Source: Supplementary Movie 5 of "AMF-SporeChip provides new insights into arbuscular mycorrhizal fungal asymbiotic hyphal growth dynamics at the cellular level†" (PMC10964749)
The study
The authors built a transparent PDMS-on-glass microfluidic device that traps spores of arbuscular mycorrhizal fungi and confines their hyphae in shallow channels filled with liquid medium. They film germination and the behaviour of asymbiotic hyphae, that is, hyphae growing without a host plant root.

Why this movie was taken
It is part of the basic description of germination and asymbiotic growth on chip. It shows Rhizophagus irregularis strain MUCL 43194, with no treatment stated. Single panel, phase contrast, no fluorescent marker; the paper reads phase-bright material inside hyphae as cellular contents and phase-dark hyphae as empty. The paper gives spore diameters of about 20–160 µm for this strain and hyphal diameters of 2–12 µm. The printed clock (hh:mm:ss) runs from 0 to 30 h. The stated interval is 20 min, but this file has 61 frames, which would fit about 30 min per frame; the true interval is unsure. Scale bar 100 µm.

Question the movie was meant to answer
What changes, if any, occur along an asymbiotic hypha over 30 h, where, and when?

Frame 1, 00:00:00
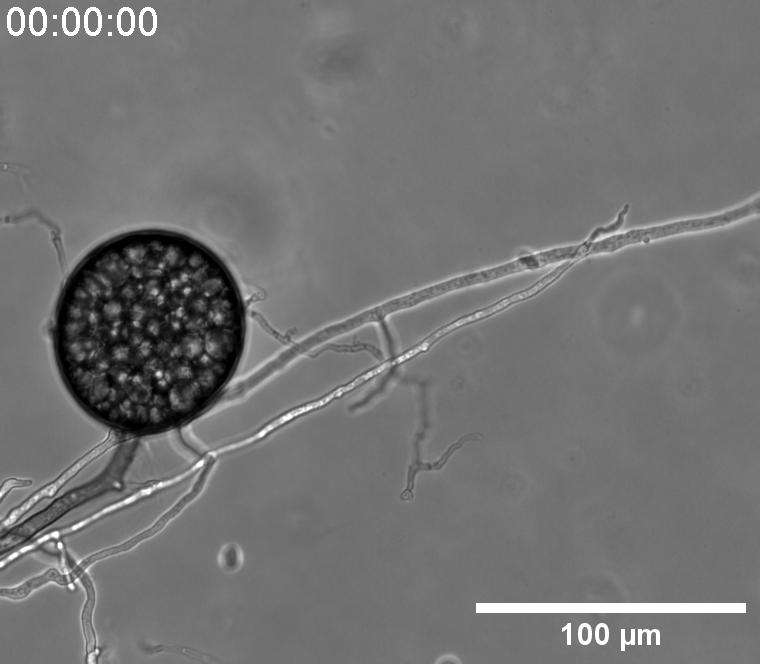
The system is a spore of *Rhizophagus irregularis* and the hyphae around it, living without a host root. This fungus is an obligate symbiont that, from other work, cannot make its own long-chain fatty acids, so hyphae growing without a plant run on spore reserves, mainly lipid. Its hyphae are largely coenocytic: nuclei, organelles and lipid droplets share a continuous cytoplasm and stream along it. When no root is found, these fungi are known to withdraw cytoplasm from hyphae and wall off the emptied parts with septa, conserving resources. The movie tests whether, where and when a hypha's contents change over 30 h.

The spore, about 70 µm across, is still packed with globules, probably lipid, so its reserves do not look exhausted. A broad, dark-walled stalk at its base is probably the subtending hypha. The wide hypha passing the spore holds grey, granular material. The thinner one beside it carries dense phase-bright contents near the spore that thin out distally, and beyond the crossing it ends in a narrow, wavy, dark tip that looks empty. Several fine side branches are similarly dark. Contents are therefore already unevenly distributed, but one frame cannot tell whether the thinner hypha is filling, growing or retracting.

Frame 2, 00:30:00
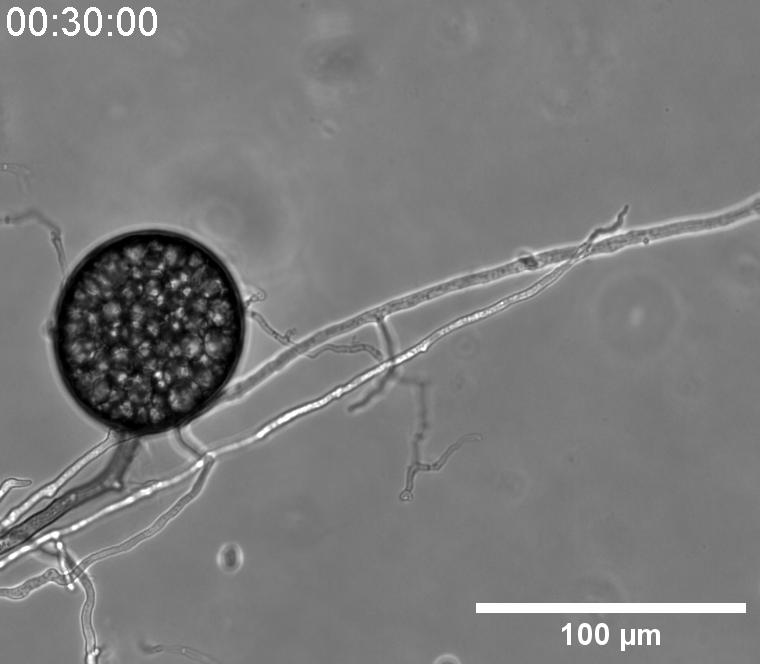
The hyphal network neither grows nor retracts visibly over this half hour. The thin hypha's narrow, wavy tip and the fine dark branches keep their position and shape, so tip extension is stalled or too slow to see here. Growing hyphae of this fungus normally advance clearly in that time.

The contents of the thin hypha do seem to rearrange slightly. The stretch just beyond the branch point beside the spore looks brighter and more continuous than its earlier granular pattern, while the distal end stays poorly filled. Cytoplasm, perhaps with lipid droplets, is probably shifting within the tube. A small focus difference could add to the brightness, and two time points cannot give a direction of flow.

The wide hypha remains grey and granular. The spore's globules keep nearly the same arrangement, with only minor changes among them, so there is no visible drain on its reserves. Nothing yet shows contents being withdrawn.

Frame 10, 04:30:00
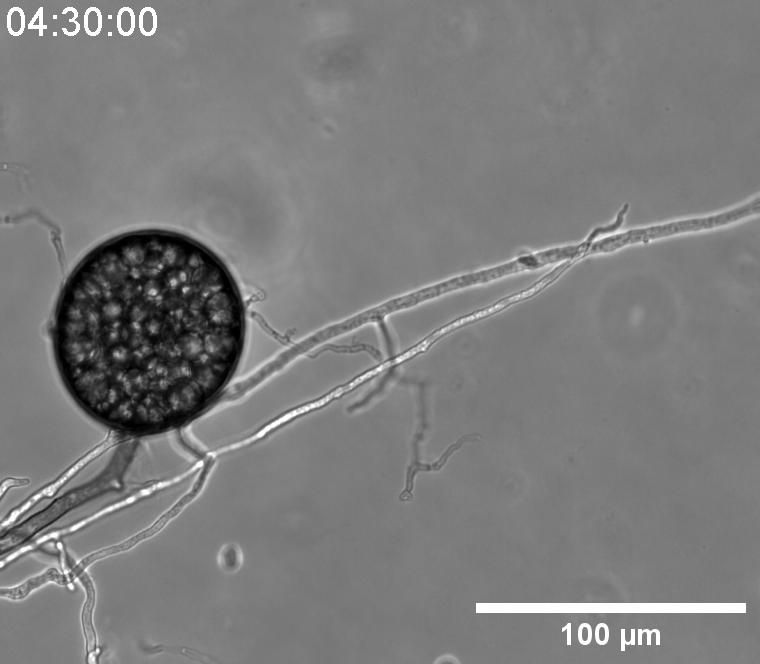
The spore is the most active part of the system here, while the hyphae hold their shape. Its globules slowly rearrange, mostly in the half nearest the stalk: by about 02:30 several large, rounded ones there have given way to a finer, less distinct texture, and this persists to 04:30. Many globules in the half away from the stalk stay recognisable and the spore wall stays sharp, so a focus change alone is unlikely. Lipid droplets are probably shifting, and perhaps being split or mobilised, in a living cytoplasm. The spore has not shrunk or visibly emptied, so export into the hyphae is unproven.

The thin hypha still carries phase-bright contents on both sides of the branch point. The brightening I noted beyond it has not progressed into distal filling. Its wavy tip and the fine dark branches have not advanced by as much as a micrometre in four hours, so tip growth is paused. Whether these tips are dead, dormant or only waiting cannot be told from their stillness. The wide hypha remains filled and granular, and no empty stretch or new septum is apparent.

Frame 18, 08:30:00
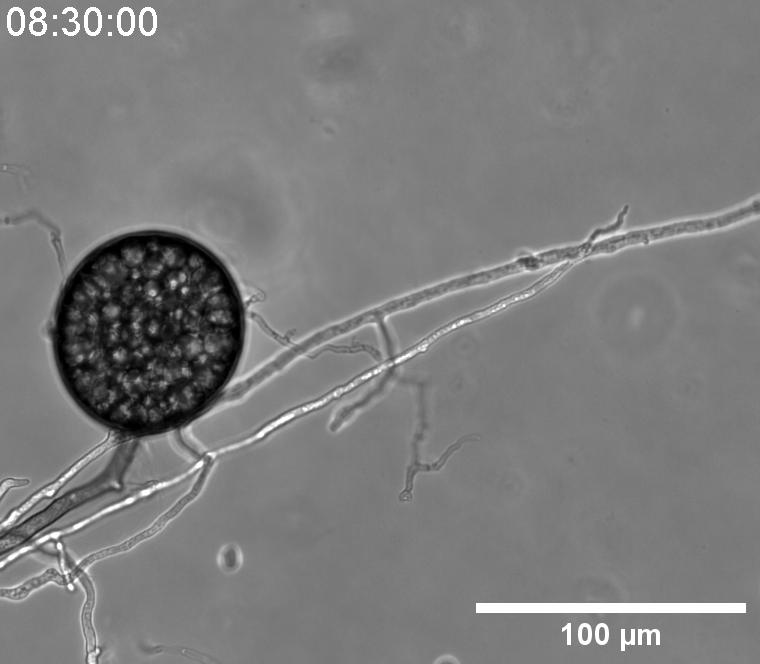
A side branch of the wide hypha is growing, so the network is not at rest. Its stem crosses the thin hypha and forks, and the fork that turns back toward the spore is still until about 05:30, then advances steadily, gaining roughly 8 µm by 08:30. The tube first widens behind a blunt, rounded tip and holds granular material, unlike the dark, wavy tips nearby; by 08:30 a slightly narrower apex leads it. This fits ordinary tip growth: vesicles fuse at the apex and add wall and membrane while turgor pushes it forward, with cytoplasm probably supplied through the stem. At about 3 µm/h it is far slower than leading hyphae of this fungus.

This tip was dormant, not dead, since it restarted after more than five hours of standing still. The sister fork and the thin hypha's wavy tip still do not move, so growth is controlled locally, perhaps by which tips receive cytoplasm. The wide hypha and the thin hypha remain filled, and the spore's globules shift only slightly, so growth this small causes no visible drain.

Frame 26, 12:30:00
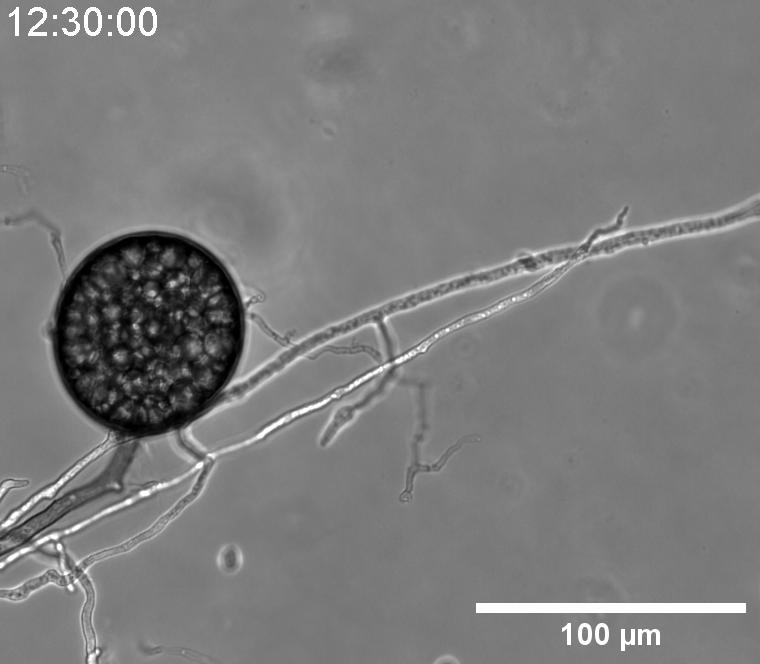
The growing fork of the wide hypha's side branch has stopped again, so its extension was a short burst, not a return to sustained growth. Its tip advances about 6 µm, nearly all by 10:00, then holds its place. A swelling with grains inside it becomes more distinct where growth had restarted at about 06:00–06:30, roughly 7 µm behind the tip position of 08:30, and a narrower segment lies beyond it. Such a shape suggests that the old apex first swelled when growth resumed and that a smaller apex then took over, perhaps as vesicle supply became focused.

The wide hypha becomes coarsely granular, clearly so by about 10:30–11:00, with dark grains along much of its length. Its cytoplasm is probably reorganising, through clustering organelles or growing vacuoles, though a focus shift could sharpen the grains. The thin hypha stays bright near the spore. Between its two crossings its bright contents resolve into separate round beads, perhaps lipid droplets merging, with clearer stretches between them. No septum or clearly emptied segment is visible. The spore's globules keep rearranging, with larger rounded ones near the wide hypha, possibly lipid droplets merging.

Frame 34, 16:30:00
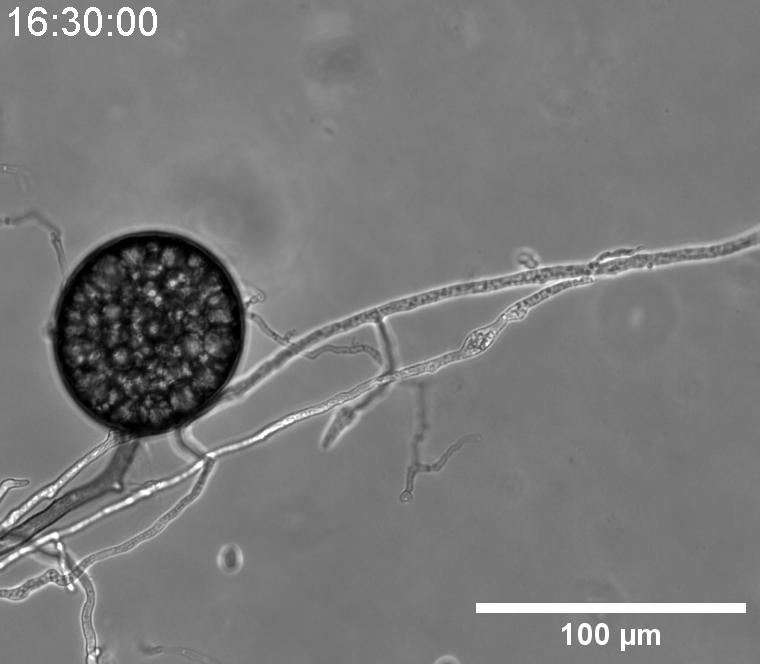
The thin hypha begins remodelling its wall well behind its tip, swelling at two places between the side-branch crossing and its crossing with the wide hypha. Faint bulges at 13:00–14:00 are distinct by 15:00, and by 16:00 the larger is about 9 µm wide in a tube of roughly 4 µm, packed with grains; it changes little after that. The wall has probably loosened locally and yielded to turgor, as before branching or intercalary vesicle or spore formation, but no branch has emerged and stress swelling is also possible.

Phase-bright contents fade on the spore side of the swellings, so material may be collecting there, though dilution or vacuole growth could look similar. The bulges arise in the stretch that held bright droplets beforehand.

Mostly between 15:00 and 16:00, both hyphae shift sideways and the dark wavy tip swings along the wide hypha. That is displacement, not tip growth; expansion of the swelling hypha or a pull from outside the view could drive it. The spore does not visibly empty.

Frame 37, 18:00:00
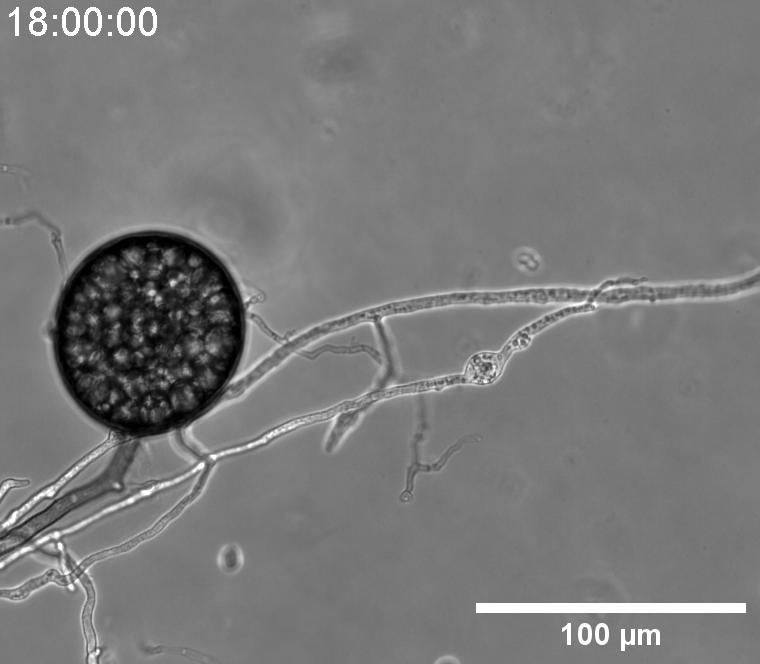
The thin hypha is ballooning at the swelling beside the crossed side branch, so the pause I read around 16:00 was only temporary. The spindle, about 9 µm wide at 16:30, rounds up to about 12 µm by 18:00, clearest from 17:30, and grains fill it. The smaller swelling also becomes rounder, while the neck between them stays narrow. Turgor is probably stretching a locally weakened wall that is rounding rather than pushing out a tip. This could be intercalary vesicle formation or stress swelling; no branch emerges.

Phase-bright contents keep fading toward the spore, and the stretch beside the swelling turns darkly granular. Material may be moving into the swelling, but vacuole growth or dilution remains possible.

The wide hypha swings toward the thin one, increasingly fast and by up to about 15 µm at its far end, carrying the wavy tip along and kinking the thin hypha at its swellings. The larger movement far from the swelling favours a force from outside the view. The spore barely changes.

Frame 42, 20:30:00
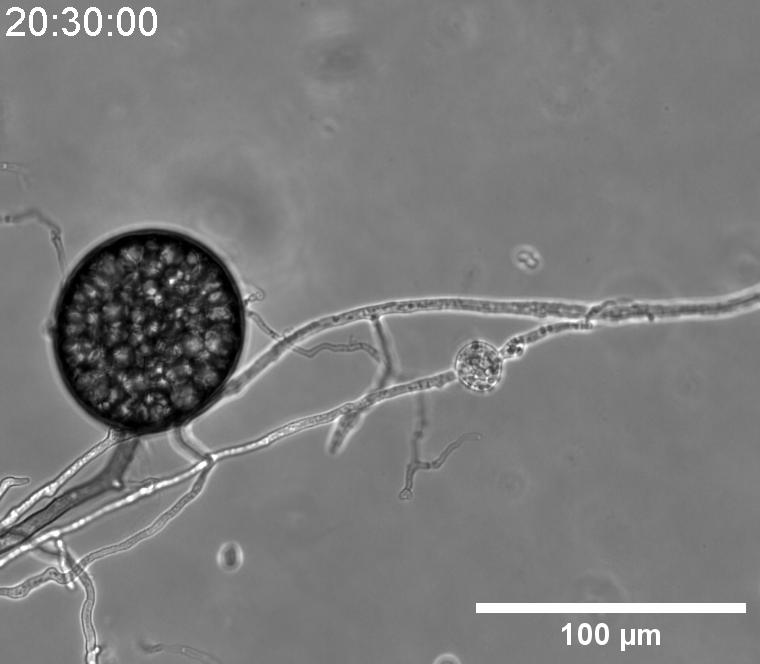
The thin hypha is turning its larger swelling into a nearly spherical vesicle-like body, which widens from about 12 to 18 µm without pausing. If it is a sphere, its volume roughly triples, gaining as much as some 150 µm of 4 µm-wide tube holds. The thin hypha does not visibly collapse, so water uptake or supply from elsewhere in the network probably contributes.

Coarse grains cluster inside around 19:00, then spread through most of the larger lumen by 20:30. This suggests that cytoplasm or droplets are arriving or being made, not just water diluting what was there. The round outline fits isotropic wall expansion, and intercalary vesicle or spore formation now seems likelier than branching, though stress swelling is not excluded. The smaller swelling barely grows but fills with dark, rounded inclusions, so expansion is local. The tube beyond it keeps the row of dark grains that formed by about 17:30, out to its far end, so it still holds contents and no cross-wall is visible in it.

The wide hypha's swing slows after 19:00 and nearly stops by 20:00 while swelling continues, further separating the two processes. The spore shows no visible drain.

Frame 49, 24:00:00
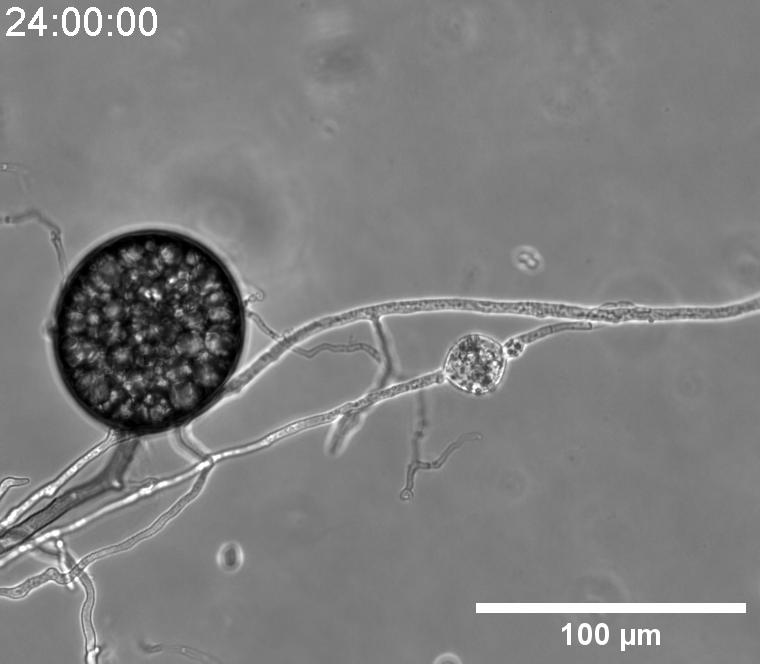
The thin hypha keeps inflating its vesicle-like body and empties the tube beyond it, walling it off. The body widens from about 18 to 23 µm, which roughly doubles its volume if it is a sphere; the gain stays near 900 µm³ per hour, as a steady inflow of water or cytoplasm would give. Grains still fill it and have not thinned out as the lumen enlarged, so material is probably still arriving or being made.

In the outer tube, dark grains reach the far end until about 21:00, clear from its outer half by 22:00 and from most of the rest by 23:00, while the smaller swelling stays packed with rounded inclusions. Contents leave the far end first, so cytoplasm is probably retracting toward the swellings. A cross-wall is distinct at the far end from about 21:30, though overlap with the wide hypha could have hidden it earlier. A second appears across the tube by 22:30–23:00, about 11 µm beyond the smaller swelling, and stays put while the tube around it becomes smooth. These are most likely septa, which in these fungi seal emptied hyphae from living cytoplasm.

Salvage of the tip side while the body fills favours a storage vesicle or young spore over passive stress swelling. The spore shows no visible emptying.

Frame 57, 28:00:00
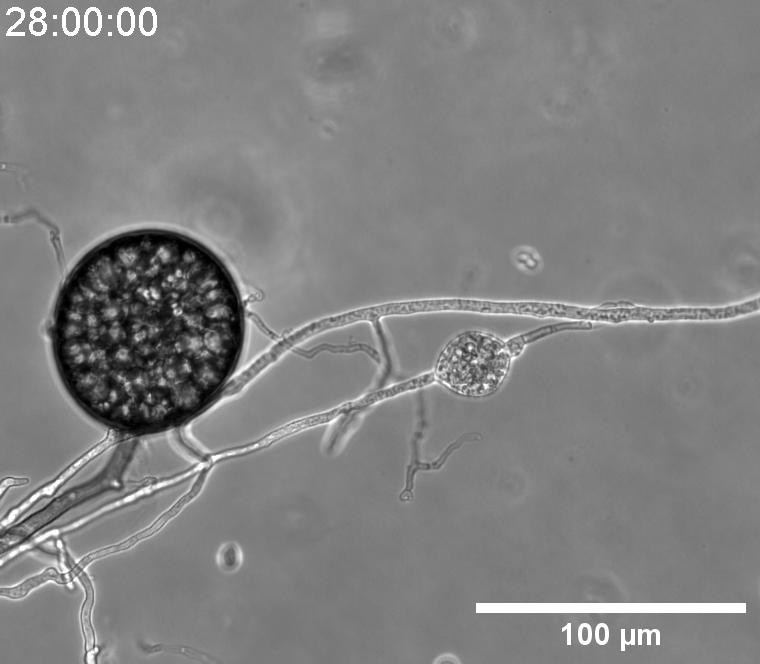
The thin hypha keeps enlarging its vesicle-like body, but less evenly: it is now about 28 µm along the hypha and 25 µm across, from 23 µm each way. Treated as a spheroid, it gains roughly 700 µm³ per hour, so inflow may be easing, within the error of these estimates. Its ends now broaden into the adjoining tube, suggesting that wall yielding has spread into the necks.

The smaller swelling passes its contents on. Its dark inclusions are clear until about 24:30; at 25:00 one sits in the neck leading to the body, and by 26:00 the swelling is a paler lobe with only small inclusions. They have probably moved into the body through the open neck, though some could have broken up in place.

A third cross-wall then forms where this lobe meets the emptied tube, faint at about 27:00 and clear at 28:00. The body and lobe are thus sealed from the tip side, by septa laid down progressively closer to the body. I resolve no wall on the spore side, where the tube stays granular, so supply from there can continue. This one-sided isolation fits a young spore keeping one hypha as its stalk, but a mature spore is not shown. The old spore still does not visibly empty.

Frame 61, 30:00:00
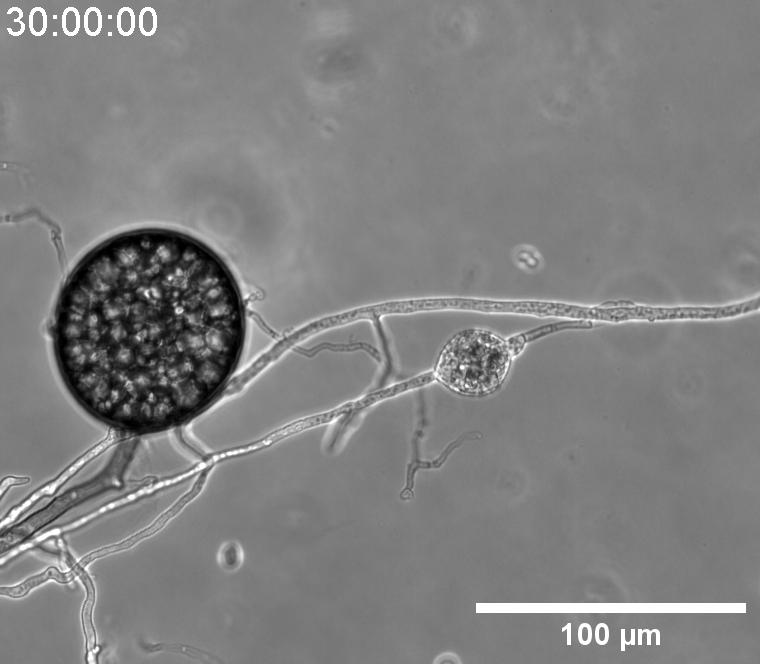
The thin hypha's vesicle-like body has almost stopped expanding: it stays close to 28 by 25 µm, so its wall has probably stiffened, or inflow has fallen. Grains still fill it and look somewhat finer by 30:00, so contents are reorganising without visible dilution. In the related *Rhizophagus clarus*, asymbiotic spores also form within hyphae, finish growing within two days of the first swelling and then enlarge no further (PMC8755765). About 14 h from first bulge to plateau fits that course, so a small new spore is the best reading.

The lobe at its distal neck persists with small inclusions, and the cross-wall beyond it is now sharp. The outer tube stays smooth, phase-dark and divided, so its emptying has not reversed in 30 h. I still resolve no wall on the spore side.

Nearer the old spore, the thin hypha's contents brighten into a row of beads, most distinct at 30:00, probably lipid-rich droplets. Their reach past the branch point varies from frame to frame, so net movement toward the body is not shown, and slight refocusing could sharpen them.

The old spore keeps its globules. The main change was local: a hypha built a swelling within its length and gave up the part beyond it. Lipid filling, a thickened spore wall and ability to germinate remain unshown.

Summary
The fungus has no host root, so from other work it probably lives on stored lipid, sharing contents through largely undivided hyphae. Most tips here stay still for 30 h. One side branch of the wide hypha extends by tip growth in a brief burst, mainly 06:00–10:00, then stops. The thin hypha instead expands behind its idle tip. Two bulges appear at 13:00–14:00, and after a short pause the larger balloons from about 17:30. It reaches about 18 µm at 20:30, 23 µm at 24:00 and 28 by 25 µm at 28:00, then nearly stops. Turgor probably stretches a locally loosened wall. Grains fill the body as it enlarges, so contents are probably arriving or being made. On its tip side, the tube empties from the far end between about 21:00 and 23:00, and cross-walls appear from 21:30, by 23:00 and by 28:00, each closer to the body. The smaller swelling loses its dark inclusions around 25:00–26:00, probably into the body. Both hyphae are also displaced, mostly between 15:00 and 20:00. The old spore's globules rearrange, but it does not visibly empty.

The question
The movie answers this well for where and when. The thin hypha forms a rounded, granular swelling within its length, between its crossings with the side branch and with the wide hypha. It is absent at 08:30, distinct by 15:00, nearly spherical by 20:30 and close to its final size by 28:00. Beyond it, the hypha is emptied and cut off by septa; toward the spore it stays granular, with no wall resolved. Swelling, retention of contents, one-sided isolation and a growth plateau together fit a young spore, and the authors describe this movie as spore formation. In *R. clarus*, asymbiotic spores also arise within hyphae and finish within two days of swelling (PMC8755765). Phase contrast cannot show lipid filling, spore wall layers or viability.

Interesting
First, the wall yields behind an idle tip, and the hypha then abandons that tip, closing it off in steps that approach the body. This looks like a switch from exploring to packaging reserves; good confidence in the sequence, moderate in the purpose. Lipid, nuclear and wall stains, plus a germination test, would settle whether the product is a working spore.

Second, supply must come largely from elsewhere. The emptied tube, about 25 µm long and 4 µm wide, holds some 300 µm³, only a few per cent of the swelling's roughly 9,000 µm³. The rest is water or material from the spore side. The body equals about 5% of the old spore's volume, so the spore's unchanged look cannot rule it out as the source, but its connection to this hypha is not established. Lipid-dye photobleaching beside the swelling could reveal direction of flow.

Third, the wide hypha moves more than 25 µm at its far end while a nearby rounded body stays put, so this is real displacement. The bulges appear first, so this visible movement probably did not start them, though bending may have influenced later expansion. The cause is unknown; a wider view with tracer beads would test flow against pulling.

